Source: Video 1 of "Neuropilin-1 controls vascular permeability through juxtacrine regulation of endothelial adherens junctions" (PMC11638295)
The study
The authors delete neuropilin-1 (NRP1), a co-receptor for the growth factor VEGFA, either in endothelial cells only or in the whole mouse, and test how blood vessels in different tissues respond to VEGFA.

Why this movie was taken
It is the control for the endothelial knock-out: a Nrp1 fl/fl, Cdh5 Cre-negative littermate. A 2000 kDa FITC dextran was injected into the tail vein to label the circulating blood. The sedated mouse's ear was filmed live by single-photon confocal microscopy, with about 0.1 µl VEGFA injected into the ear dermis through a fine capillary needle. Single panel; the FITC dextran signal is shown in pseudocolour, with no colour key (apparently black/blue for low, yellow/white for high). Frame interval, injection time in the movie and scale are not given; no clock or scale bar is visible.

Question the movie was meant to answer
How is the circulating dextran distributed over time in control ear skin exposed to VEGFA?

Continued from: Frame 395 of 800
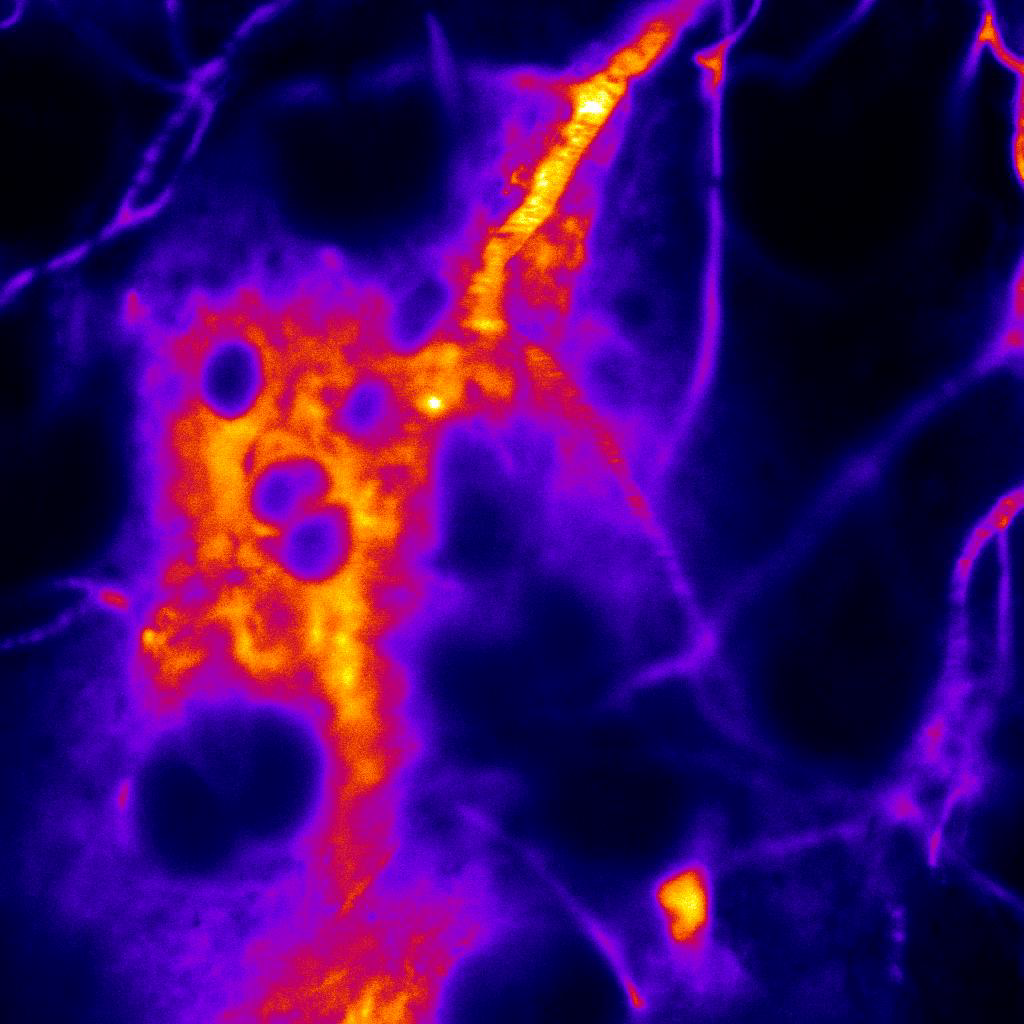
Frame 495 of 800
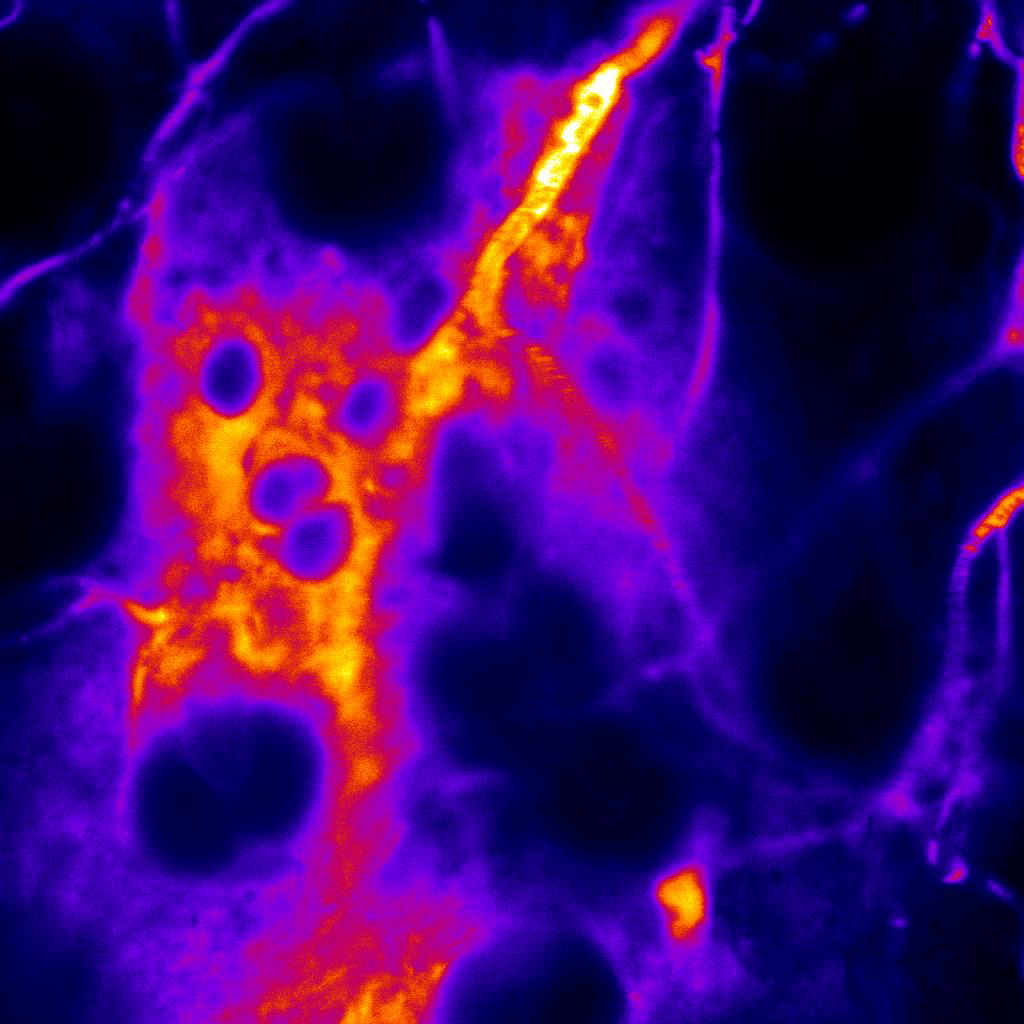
Plasma is re-entering a vessel beside the leak, so its loss was not permanent. The parallel vessel, nearly empty at 395, regains dextran by 412 both below its fork and alongside the large dark body. Its upper stretch fades around 445 and is bright again by 495, while the rounded bodies hold position. Intermittent flow therefore fits better than the lasting stall or collapse I considered; shifting red-cell plugs or changing pressure could cause it.

The deposit has nearly plateaued, gaining only faint haze toward the fork. Its flank still ends abruptly along the parallel vessel, suggesting that matrix or a tissue boundary confines the polymer. Net escape has probably slowed, through partial resealing or a smaller driving gradient.

At the trunk junction, a compact bright spot persists through 478 but is gone by 495, when the lumen looks more continuous with the trunk below. A trapped plasma pocket or aggregate may have been released, though a slight focal shift is possible. Remote vessels fluctuate without obvious new leaks.

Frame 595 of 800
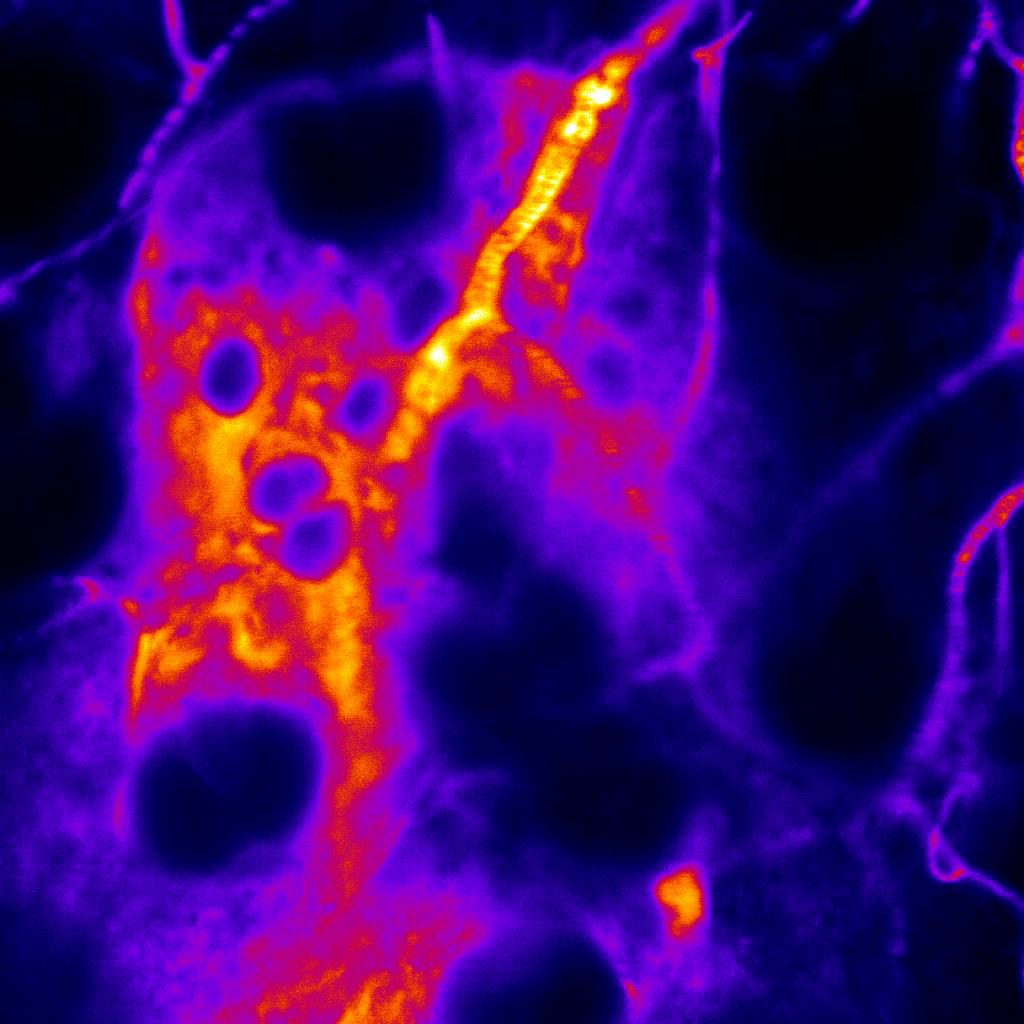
The leak has reached a near-steady state while plasma delivery around it keeps fluctuating. The main deposit holds almost the same outline and intensity around the undisplaced rounded bodies, so the polymer is neither clearing visibly nor accumulating much. Only the halo along the side branch still fills in modestly. That branch keeps its cross-striping through 589, a sign of red cells passing the scan, and turns patchy only at 595, probably a passing plasma gap. The remote capillary leak and the distant junction halo have slowly dimmed since their peaks, although the upper trunk's plasma has not, so these exits have probably weakened and tracer is dispersing.

Plasma supply also varies at the trunk junction, which fades around 562 and refills by 571; at 595 fine cross-striping marks the lumen just above it. The parallel vessel's upper stretch shrinks to a short plasma pocket at 512, then refills gradually through 545–562 and stays filled to 595, while its connecting branches alternate. With the surrounding tissue nearly steady, this favours intermittent perfusion, although slow focal drift could still shape the arch. A remote capillary loop, previously broken into plugs, now carries a more continuous plasma column without a new halo of its own.

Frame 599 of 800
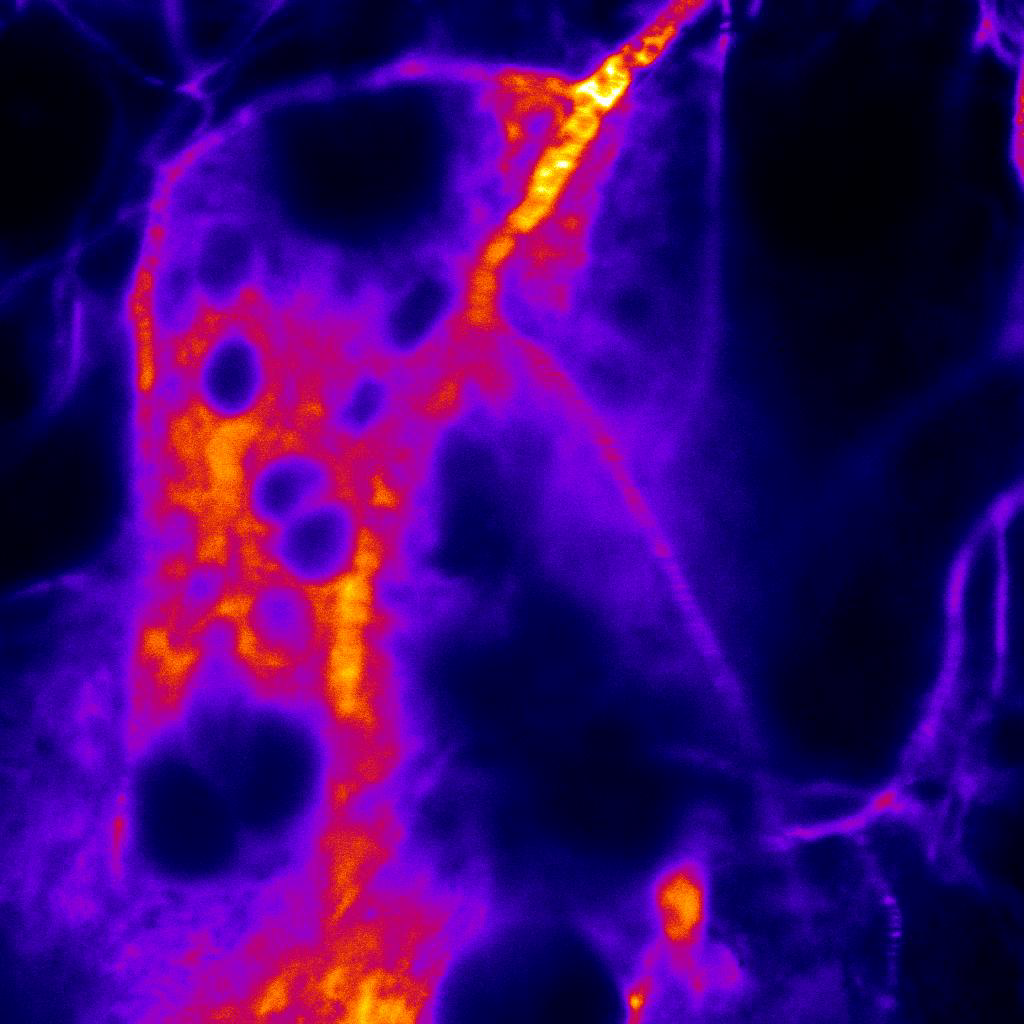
The dermis is displaced again, so its vessels and deposit are now seen at another depth; the abrupt dimming is not clearance. Within one frame, at 596, the deposit and lower trunk fade together while other capillaries sharpen. By 599 much of the deposit has returned around the same rounded bodies, and extra dark bodies show between them, so escaped dextran fills the spaces around these structures through some thickness of tissue. Needle movement or fresh pressure could have pushed the skin, but neither is visible.

The plane shifts part of the way back toward that of frame 1. The parallel vessel's arch over the large dark body to the upper trunk, seen at the start and faint since about 361, is at once continuous with plasma. Some of its long fading was therefore tissue moving out of focus rather than lost flow, although the separate plugs and refilling in its limb still point to intermittent perfusion. The straight, finely striped side branch follows its frame 1 course through the halo and still carries plasma, so its patchiness at 595 was not a lasting loss. No new leak site is evident.

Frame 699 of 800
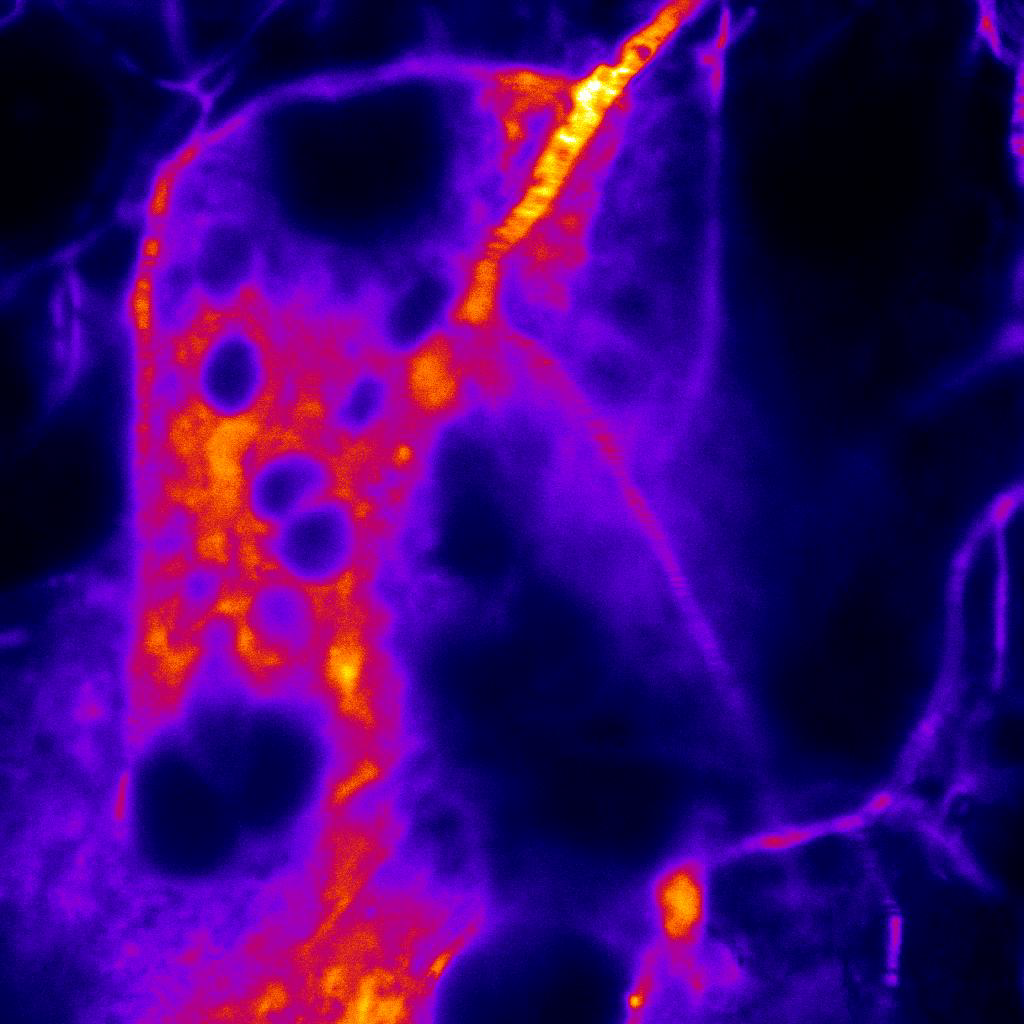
The leak holds steady while red cells still move through the vessels crossing it. The deposit keeps nearly the same outline and intensity around the same dark bodies, so any continuing escape is roughly balanced by clearance, or both are slow.

The side branch through the halo stays finely striped, and a sharp-ended plasma gap at about 665 is refilled within a couple of frames. This supports the earlier view that it still conducts, the gap probably being a passing train of red cells or a leukocyte. The lower trunk looks less regular: its long plasma column breaks into separate patches at times, and a compact pocket just below the junction brightens around 655, fades near 691 and returns by 699. Packed red cells may be holding up and releasing plasma in the leaking segment, though its lumen is hard to distinguish from the deposit.

Across the field, a capillary fills with plasma up to the remote leak by 649. This probably shows the vessel from which that bright spot escaped: the spot grew only after 105 and now stays level above its haze, as a retained deposit would.

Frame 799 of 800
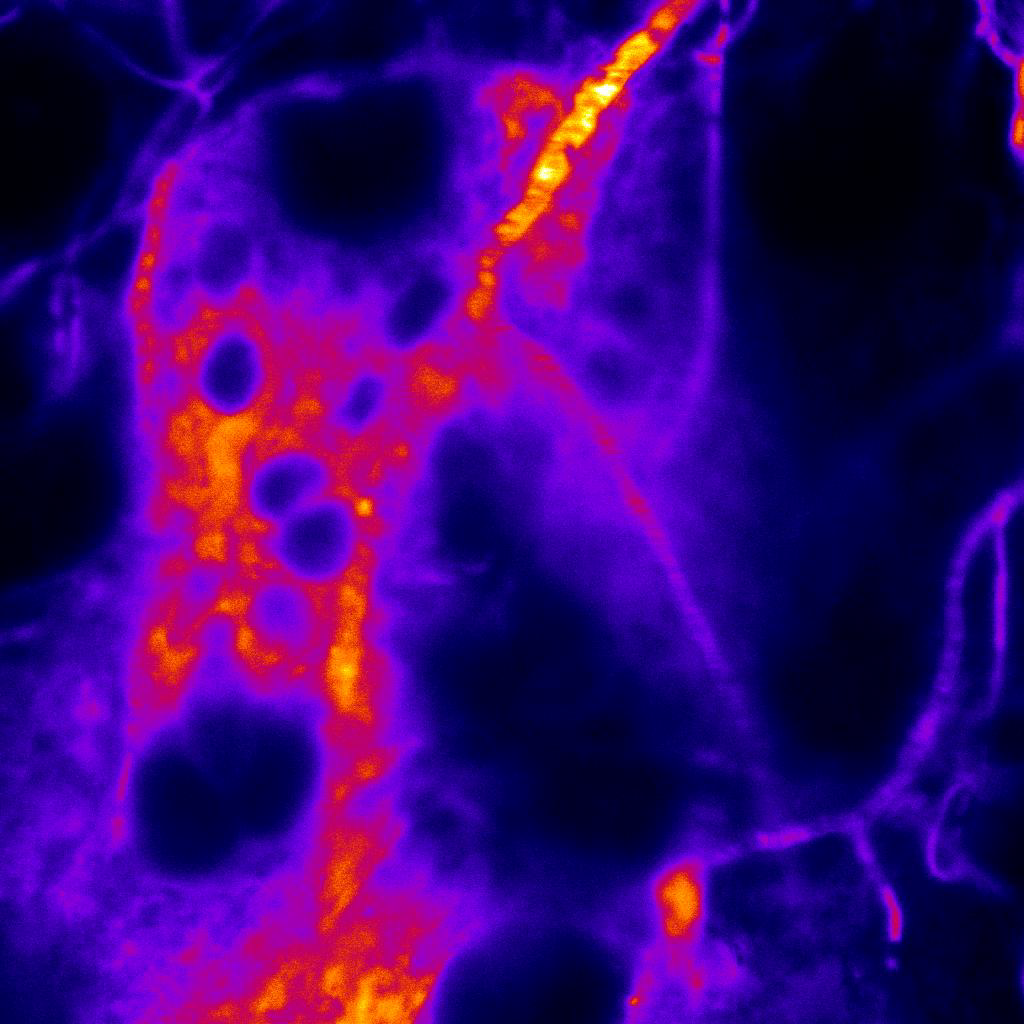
The leak stays at its plateau to the end of the movie, but blood in the leaking trunk is still being rearranged. A slanted plasma patch low in the trunk holds its place through 743, weakens at 749 and is gone by about 757. By 783 a chain of plasma segments reconnects the junction with the lower trunk, and the pocket below the junction brightens with it, then shrinks by 799. Any obstruction was therefore not lasting; packed red cells probably shift intermittently, though the deposit still obscures the lumen. The upper trunk's plasma column thins for a moment at 717 and is back by 719, consistent with a passing train of cells, while the parallel vessel ends beaded and faint below its upper stretch.

The deposit keeps its outline around the same dark bodies, so the dermis is retaining the polymer, with escape and clearance slow or balanced. The remote leak holds level too, and other distant capillaries carry changing plasma plugs without new haze. Overall, the control endothelium leaked at several separated sites while sparing many vessels, as VEGFA acting with NRP1 present would predict, but this movie alone cannot exclude a needle contribution or show that NRP1 is required.

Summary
The ear's dermal vessels carry dextran-labelled plasma, and their endothelium decides whether this very large polymer stays inside. At frame 1 the barrier is intact, with clean vessel edges and dark tissue. Tissue movement around frames 9–61, perhaps from the needle, hides and restores vessels without visible escape. From 105 the lower main trunk, a remote capillary and the trunk's deeper course at the field edge begin to leak almost together. A distant junction gains a halo from about 131, dextran fills the dermis around rounded bodies that exclude it, and leakage or tracer climbs the trunk by 231–295. VEGFA loosening endothelial junctions through VEGFR2 and NRP1 would fit this pattern. Many capillaries keep the tracer, so opening is selective. From about 328 plasma in vessels bordering the leak comes and goes, partly through focal drift. The main deposit nearly plateaus by 495 and persists to 799, while the remote capillary leak dims from about 260 to 595, so escape has slowed or is balanced by clearance and spread. The jump at 596 reflects tissue displacement. Real times are unknown because the frame interval is not given.

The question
In this control ear, dextran goes from being confined to vessels (through 103) to escape beside the lower trunk and at a remote capillary (105–119), then to a broad dermal deposit with weaker distant halos (199, 295). It fills in around the upper trunk and side branch (295–595) and is retained at a near-steady level through 799, while many remote capillaries stay sharply bounded.

The movie answers the descriptive question clearly within this plane, but only partly shows a VEGFA response. In the same kind of ear preparation, VEGFA but not PBS caused leakage, and escape of 2000 kDa dextran was transient [PMC6048163], which fits the separated sites and plateau here. Still, injection is neither visible nor timed, needle injury is not fully excluded, focal jumps and the field edge prevent measuring total leakage, and NRP1's role needs the knock-out comparison.

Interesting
Plasma signal beside the leak is intermittent: the parallel vessel's limb is nearly empty at 383–401, refills by 413 and fluctuates afterwards. Its arch to the upper trunk also fades, but returns at once when the tissue shifts at 596, so part of that fading was focus. Plasma loss could leave packed red cells that stall and release, or swelling could compress capillaries. I am moderately confident that flow varies, but unsure why. Labelled red cells, fast line scans and three-dimensional imaging would test this.

Leakage begins almost simultaneously at the trunk and a remote capillary and about 25 frames later at a separate junction, sparing many vessels between. This may reflect venous identity, receptor or junction differences, or uneven VEGFA delivery. The selectivity is fairly certain, its cause is not. Venous markers, labelled VEGFA and a vehicle injection would separate these.

The main deposit stops abruptly along the parallel vessel and surrounds stable dark bodies, probably adipocytes, suggesting that dermal structure confines the polymer. I am confident of the exclusion, less so of the barrier. Lipid dye, collagen imaging and directly injected dextrans of several sizes would test it.

